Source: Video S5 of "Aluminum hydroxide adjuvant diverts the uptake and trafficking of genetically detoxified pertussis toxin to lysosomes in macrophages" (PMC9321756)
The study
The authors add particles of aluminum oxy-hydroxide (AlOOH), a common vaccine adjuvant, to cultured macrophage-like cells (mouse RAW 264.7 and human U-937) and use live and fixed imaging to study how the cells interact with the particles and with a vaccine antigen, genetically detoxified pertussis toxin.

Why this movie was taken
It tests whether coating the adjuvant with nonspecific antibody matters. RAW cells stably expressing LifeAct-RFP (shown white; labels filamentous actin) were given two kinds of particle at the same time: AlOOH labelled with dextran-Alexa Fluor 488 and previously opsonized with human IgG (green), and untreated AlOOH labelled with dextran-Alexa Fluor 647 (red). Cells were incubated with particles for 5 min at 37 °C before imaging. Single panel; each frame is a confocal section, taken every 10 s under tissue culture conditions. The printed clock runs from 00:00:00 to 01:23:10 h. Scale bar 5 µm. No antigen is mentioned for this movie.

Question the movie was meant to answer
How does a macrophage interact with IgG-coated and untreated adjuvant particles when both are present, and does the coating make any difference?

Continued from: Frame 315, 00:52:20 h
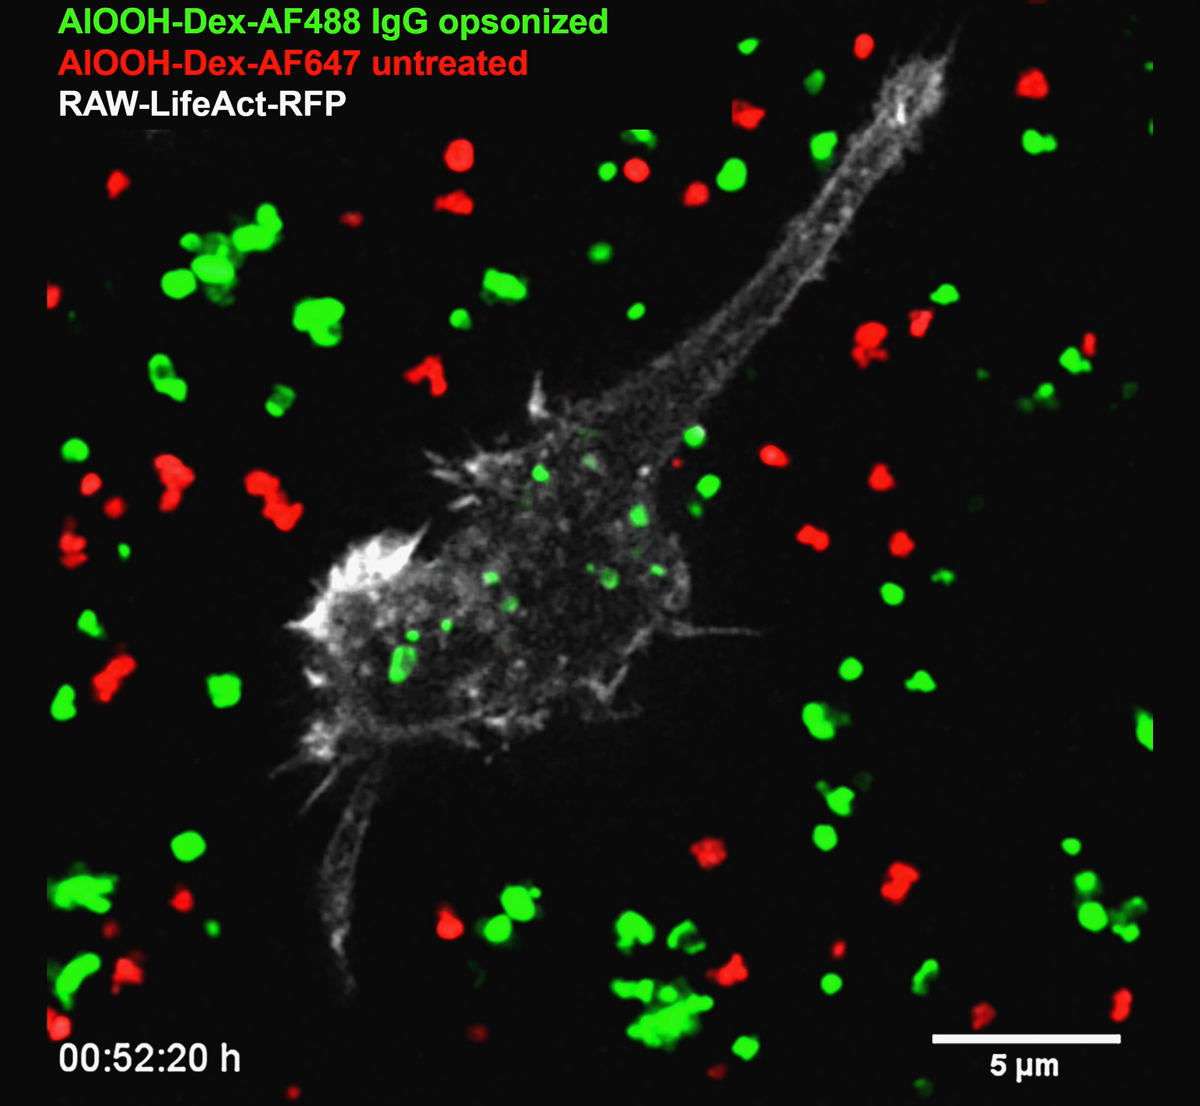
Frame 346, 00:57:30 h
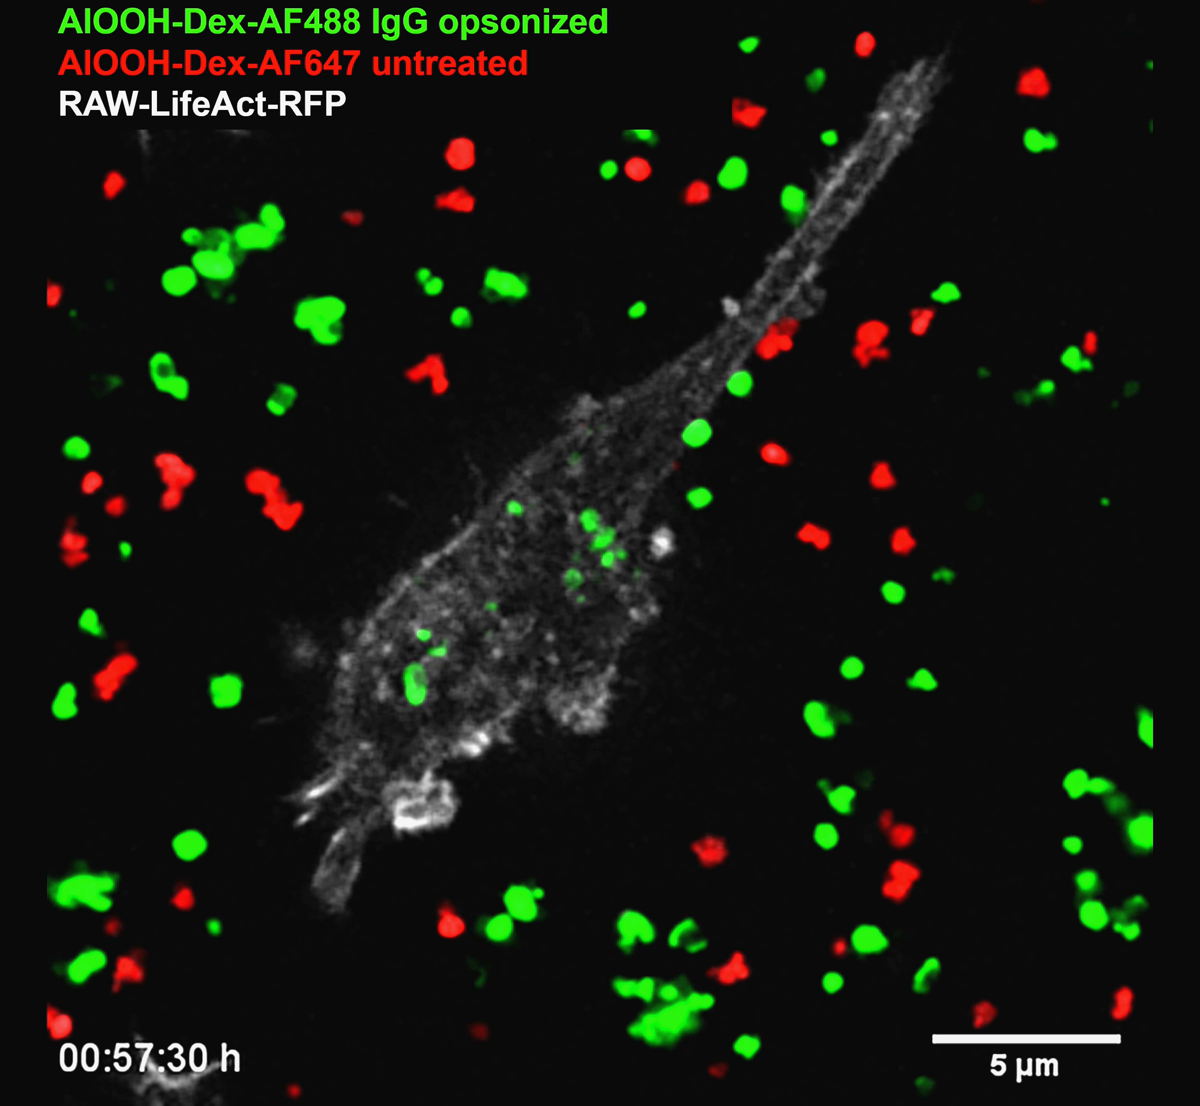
The macrophage shifts its protrusive activity to the flank already working on the IgG-coated aggregate. The upper-flank ruffle slides toward the process, splits by 55:00 and leaves a smooth edge by 57:30. Successive LifeAct-rich ruffles cross the lower flank and reach the foot base, while the foot shortens about 2 µm.

Actin spikes touch the smaller of the two opsonized particles left at the border around 55:00 to 55:50; it fades at 56:40 and is gone by 57:30. The larger stays outside. Nearby internal opsonized signals had already gathered into a cluster by 54:00, probably by phagosome transport, so uptake of the smaller particle is possible but unproven. Another opsonized particle shifts about 1.6 µm to the process border without a visible cup, perhaps drawn by membrane tethers.

An untreated particle reappears outside the lower border by 52:50; if it is the one lost by 52:20, that loss was not uptake. It fades, returns by 55:10 and flickers on, still faintly visible outside the border at 57:10, while a ruffle spreads beside it. Repeated disappearance thus reflects movement through the section more than entry.

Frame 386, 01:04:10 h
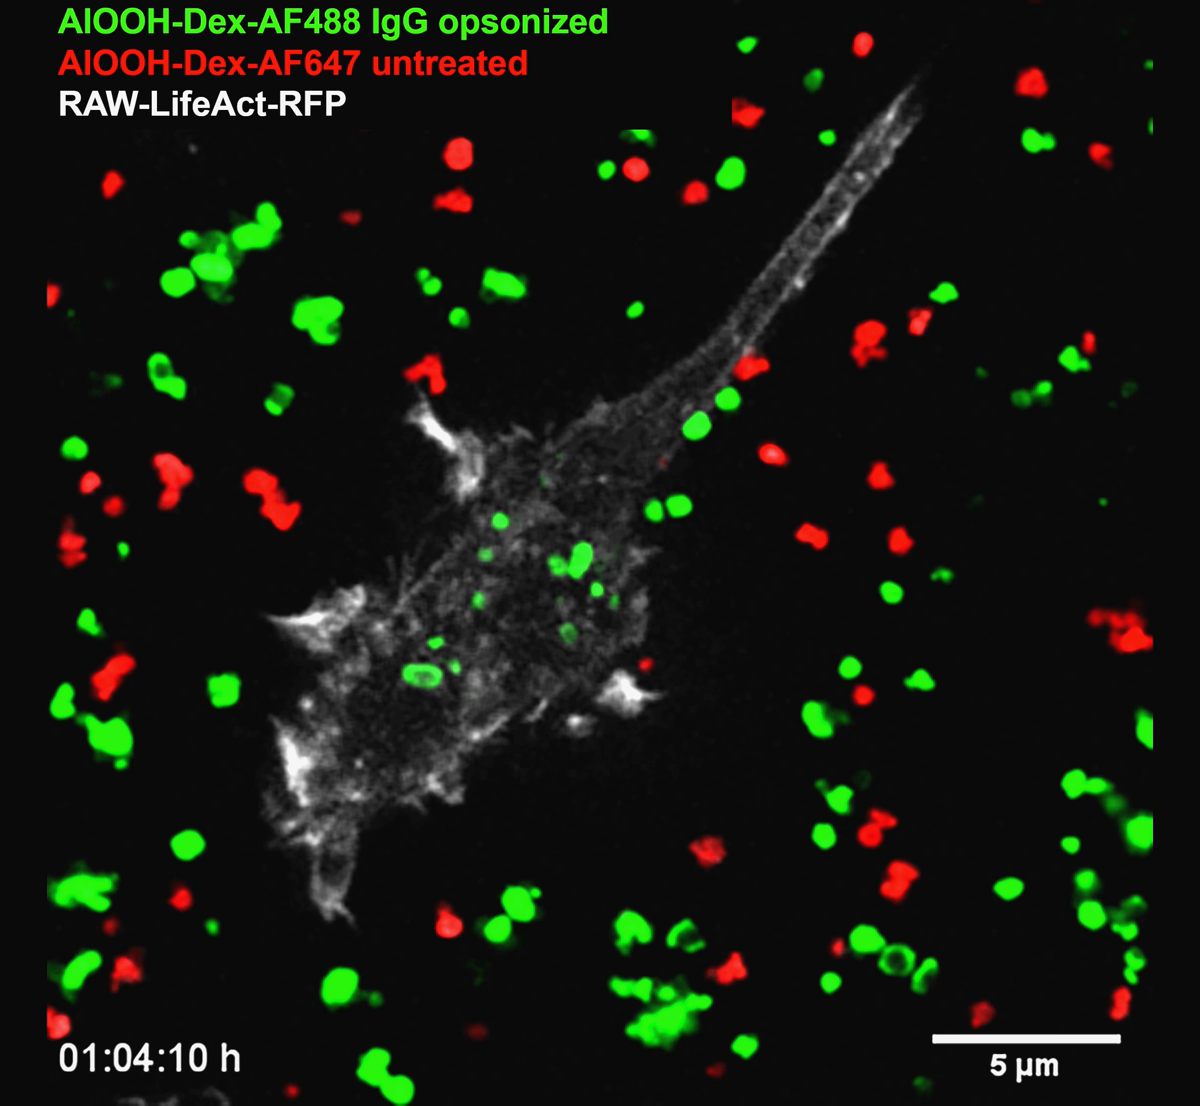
The macrophage sweeps its protrusive front around the body while its opsonized cargo stays inside. A LifeAct-rich sheet spreads along the upper flank by 58:40, peaks at 59:40 and is gone by 1:02:00. An actin ring without visible particle at 1:00:50 could be a macropinocytic cup. Actin then gathers at the foot base, and a new projection extends to the edge of an untreated aggregate by 1:04:10.

At the lower border, a ring-like ruffle rises against a small untreated particle from 1:00:20 to 1:01:10 and partly covers it, yet the particle lies outside at 1:04:10: actin contact without lasting uptake. The smaller opsonized border particle is back by 58:40, so its disappearance at 57:30 was not uptake.

Two internal opsonized signals become one elongated signal by 1:00:50, through phagosome clustering or fusion. Another turns by about 90° without an actin coat, as expected of a mobile phagosome.

An untreated aggregate shifts about 1 µm bodyward along the process, so membrane-coupled transport does not require added IgG. An opsonized particle on the shaft shrinks and vanishes by 1:02:00, its fate unresolved.

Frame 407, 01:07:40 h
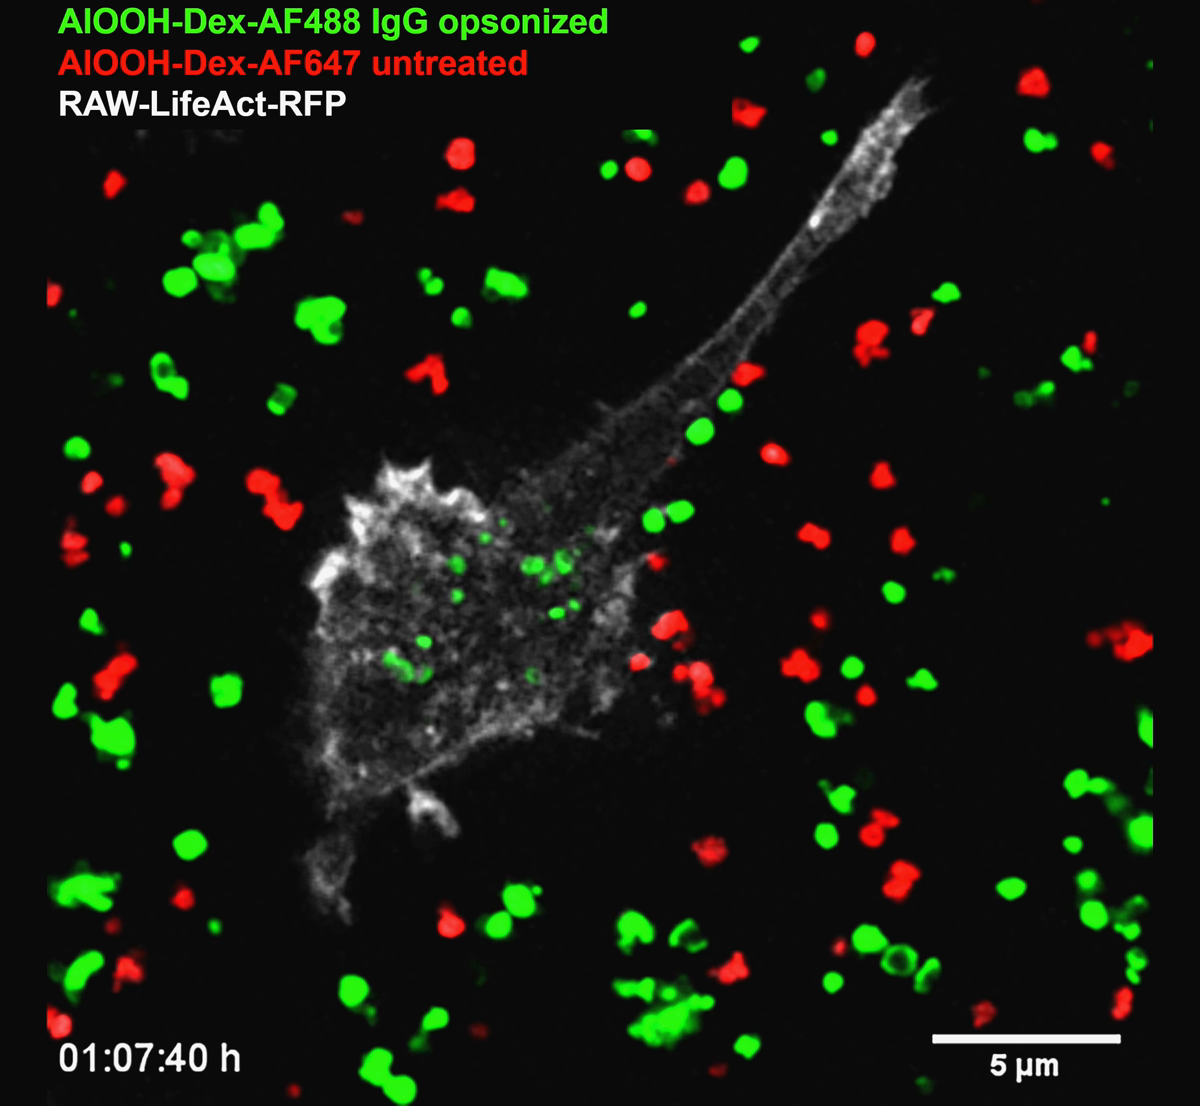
The macrophage turns its upper flank into the leading edge, while its foot-side end withdraws. The projection lets go of the untreated aggregate by 1:04:40, leaving it in place. From 1:06:00 a LifeAct-rich ruffle spreads along this flank, becomes nearly continuous by 1:07:00 and advances roughly 2 µm, probably through branched actin assembly. Actin at the foot base fades and the foot is left on a thin neck, suggesting contraction around a lingering adhesion.

On the lower flank, a ruffle swells beside the small untreated particle, then shrinks to spikes; the particle stays at the border. Several untreated particles appear there from 1:06:30, probably settling from the medium, and none visibly enters.

Inside, opsonized cargo persists without actin coats, but two larger elongated signals become clusters of smaller ones by 1:07:40. Phagosomes may be separating or dividing, or their contents breaking up, although a tilt through the section could look similar.

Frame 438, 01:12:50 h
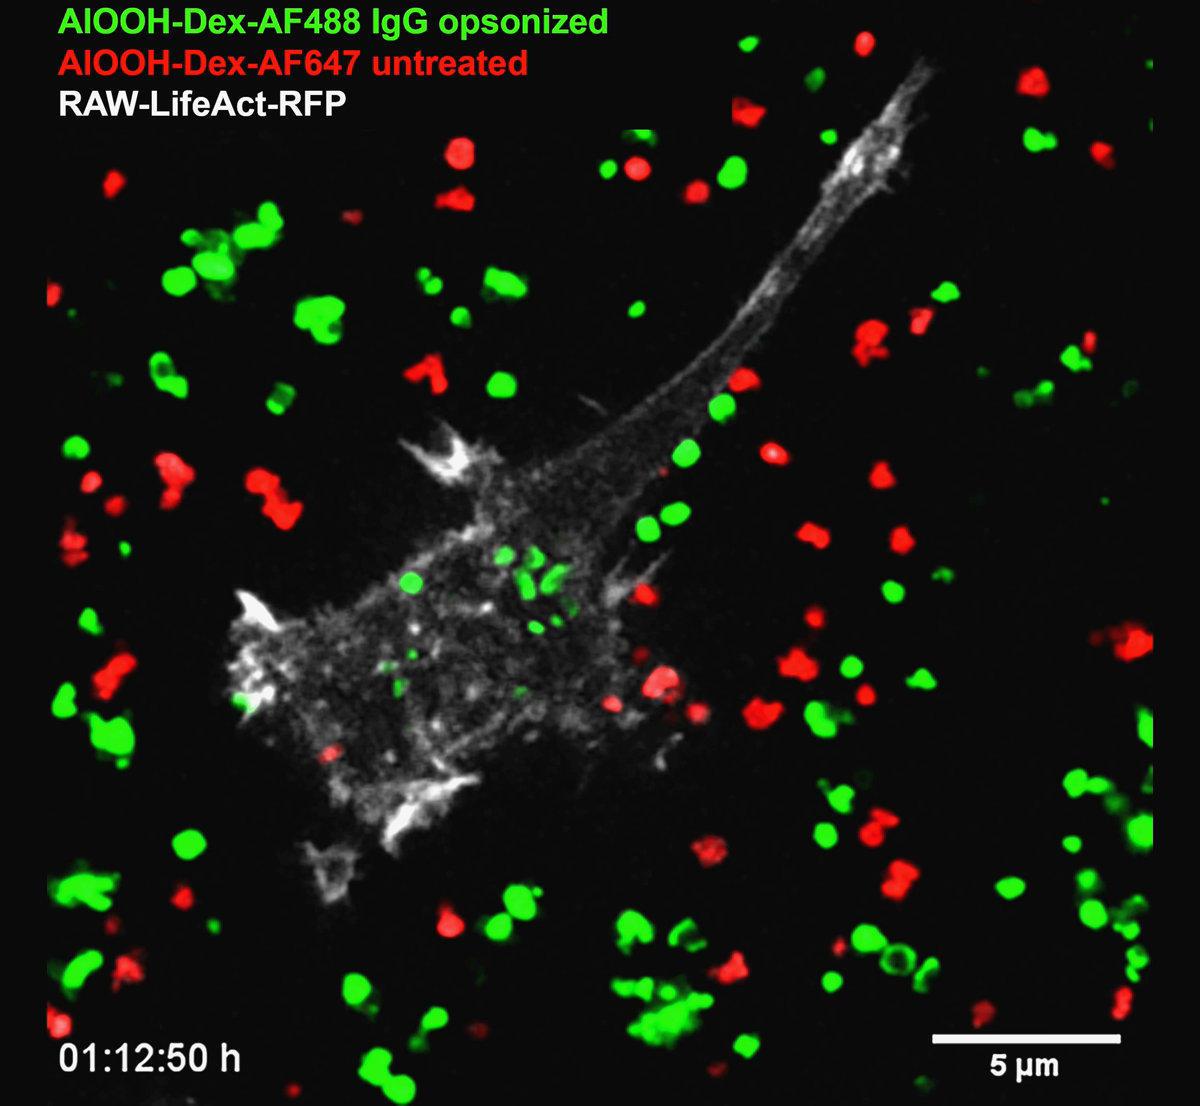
The macrophage sends its front into an IgG-coated particle after letting go of an untreated aggregate. At 1:08:30 the upper-flank ruffle reaches the edge of that aggregate, but by 1:09:20 it has withdrawn and left it in place. The LifeAct-rich sheet then swings toward the foot-side corner, advances about 2 µm and meets the opsonized particle at 1:12:00. By 1:12:50 a dense ruffle covers all but a small signal at its outer edge. Fcγ receptors probably grip the particle, but engulfment is not shown.

An untreated particle settles at the same front by 1:11:40. The edge spreads over it at 1:12:00, and by 1:12:50 it lies about 0.7 µm inside the outline, without an actin ring. It could be entering the cell or lying above or beneath the membrane.

As the upper flank retracts behind it, untreated particles at the opposite border move about 1 µm with the cell, as do opsonized ones beside the process. Adhesion therefore needs no added IgG.

Internal opsonized signals become elongated again, so their earlier splitting was probably phagosome rearrangement or tilt, not breakup.

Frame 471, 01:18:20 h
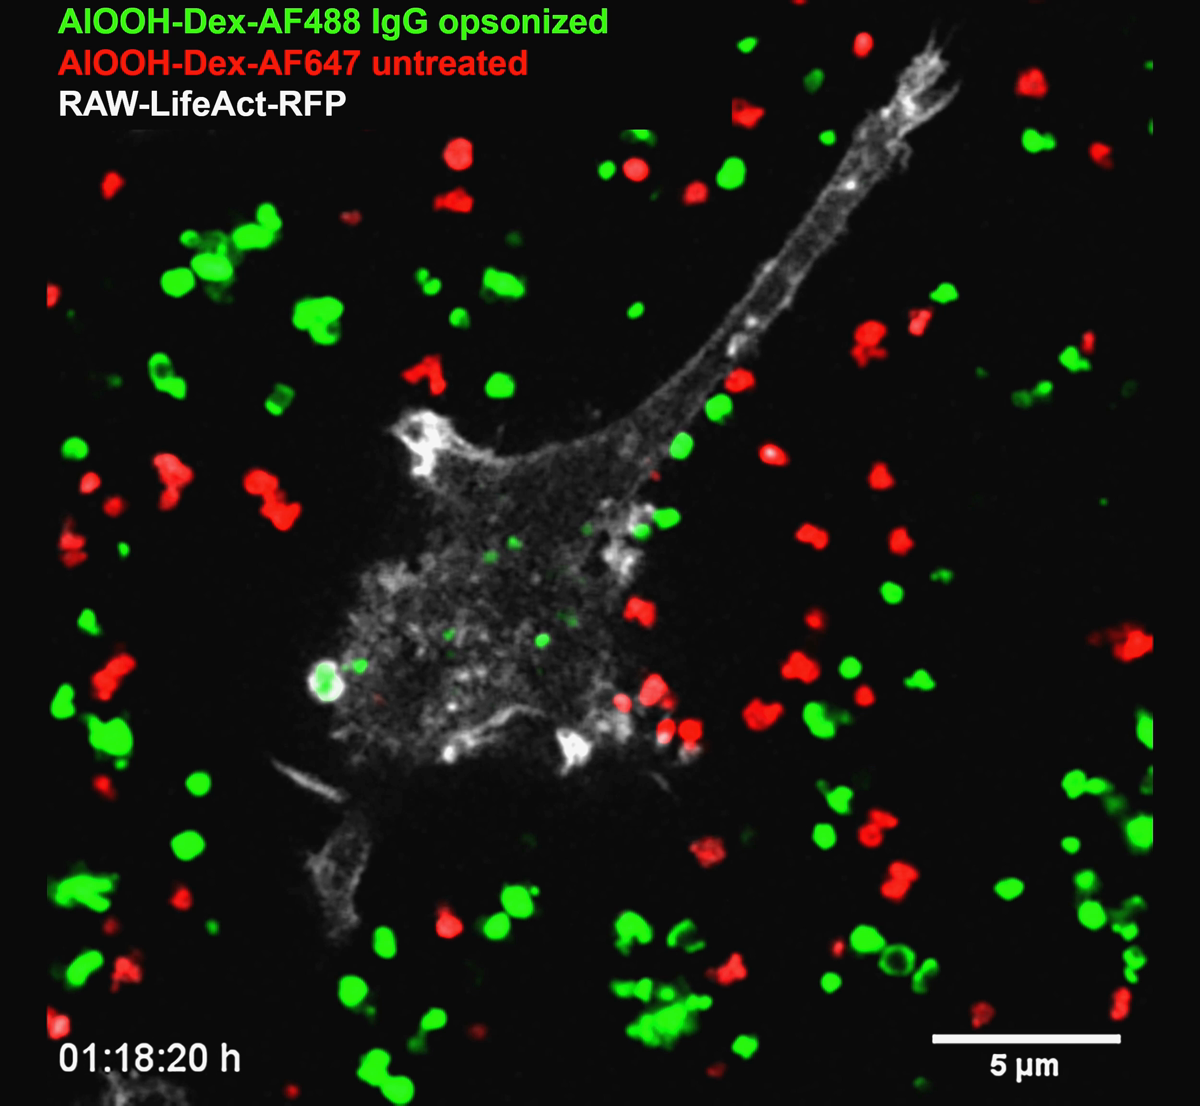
The macrophage builds its clearest phagocytic cup yet around an IgG-coated particle. Dense LifeAct-rich actin stays pressed against the particle at the foot-side corner, which draws it about 2 µm inward as it retracts. By 1:15:30 opsonized signal lies on both sides of the actin; the smaller piece slips inside by 1:17:30, as if bitten off, though tilt through the section could look similar. Actin flanks the larger piece by 1:17:20 and forms a complete ring by 1:18:20, as expected of Fcγ receptor-driven engulfment, although closure above and below is unseen.

The untreated particle overrun at the same corner shrinks after 1:13:30 but does not stay behind. A dim trace, lost at 1:16:00 and back by 1:17:00, lies about 1.5 µm inside the outline at 1:18:10, having moved some 2 µm with the retracting corner. The cell therefore carries it, probably as internal cargo mostly out of plane, or stuck to its surface.

Near the process base, a ruffle rises over two opsonized particles from 1:14:40. They fade by 1:17:00 but both return, so that loss was not uptake. An untreated particle beside it stays outside. The body withdraws from the foot, and internal opsonized cargo dims, probably as phagosomes leave the plane.

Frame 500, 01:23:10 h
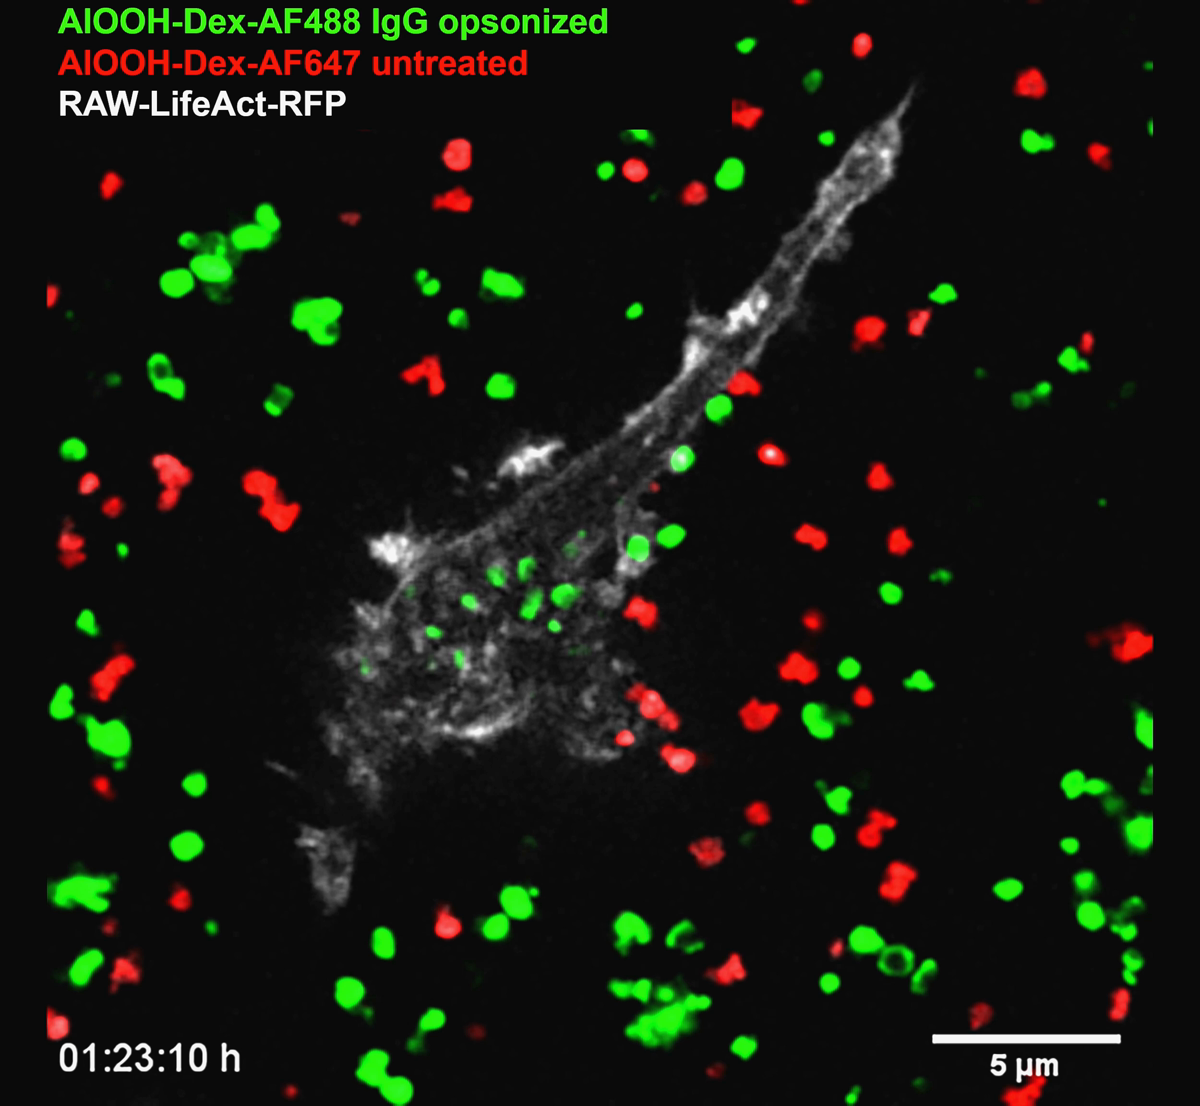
The macrophage carries the cupped IgG-coated particle inside, the most complete uptake sequence for an opsonized particle in this movie. The LifeAct-rich ring is gone by 1:19:10, leaving only a brief actin patch on the particle's outer side at 1:20:40. The particle then lies uncoated within the outline, about 1.4 µm farther inward by 1:22:20. This fits cup closure, actin disassembly and early phagosome transport. It is absent at 1:23:10, probably out of plane.

Other internal opsonized signals reappear from 1:20:00, supporting the earlier reading that they had left the section. Untreated cargo is much scarcer: the dim trace near the cupped particle is last seen about 1.5 µm inside the outline at 1:20:30, while the other untreated particles stay clustered at the lower border. Near the process base, actin partly encloses an opsonized particle without proven uptake.

The upper-flank corner builds a large ruffle by 1:21:30, which breaks into spikes and collapses, while the process tip retracts about 1 µm.

In this cell both particle types adhere and both can meet a cup, since an untreated particle was coated in actin and then uncoated at 3:10–5:50. IgG therefore seems to make engulfment more frequent, probably through Fcγ receptors, rather than possible.

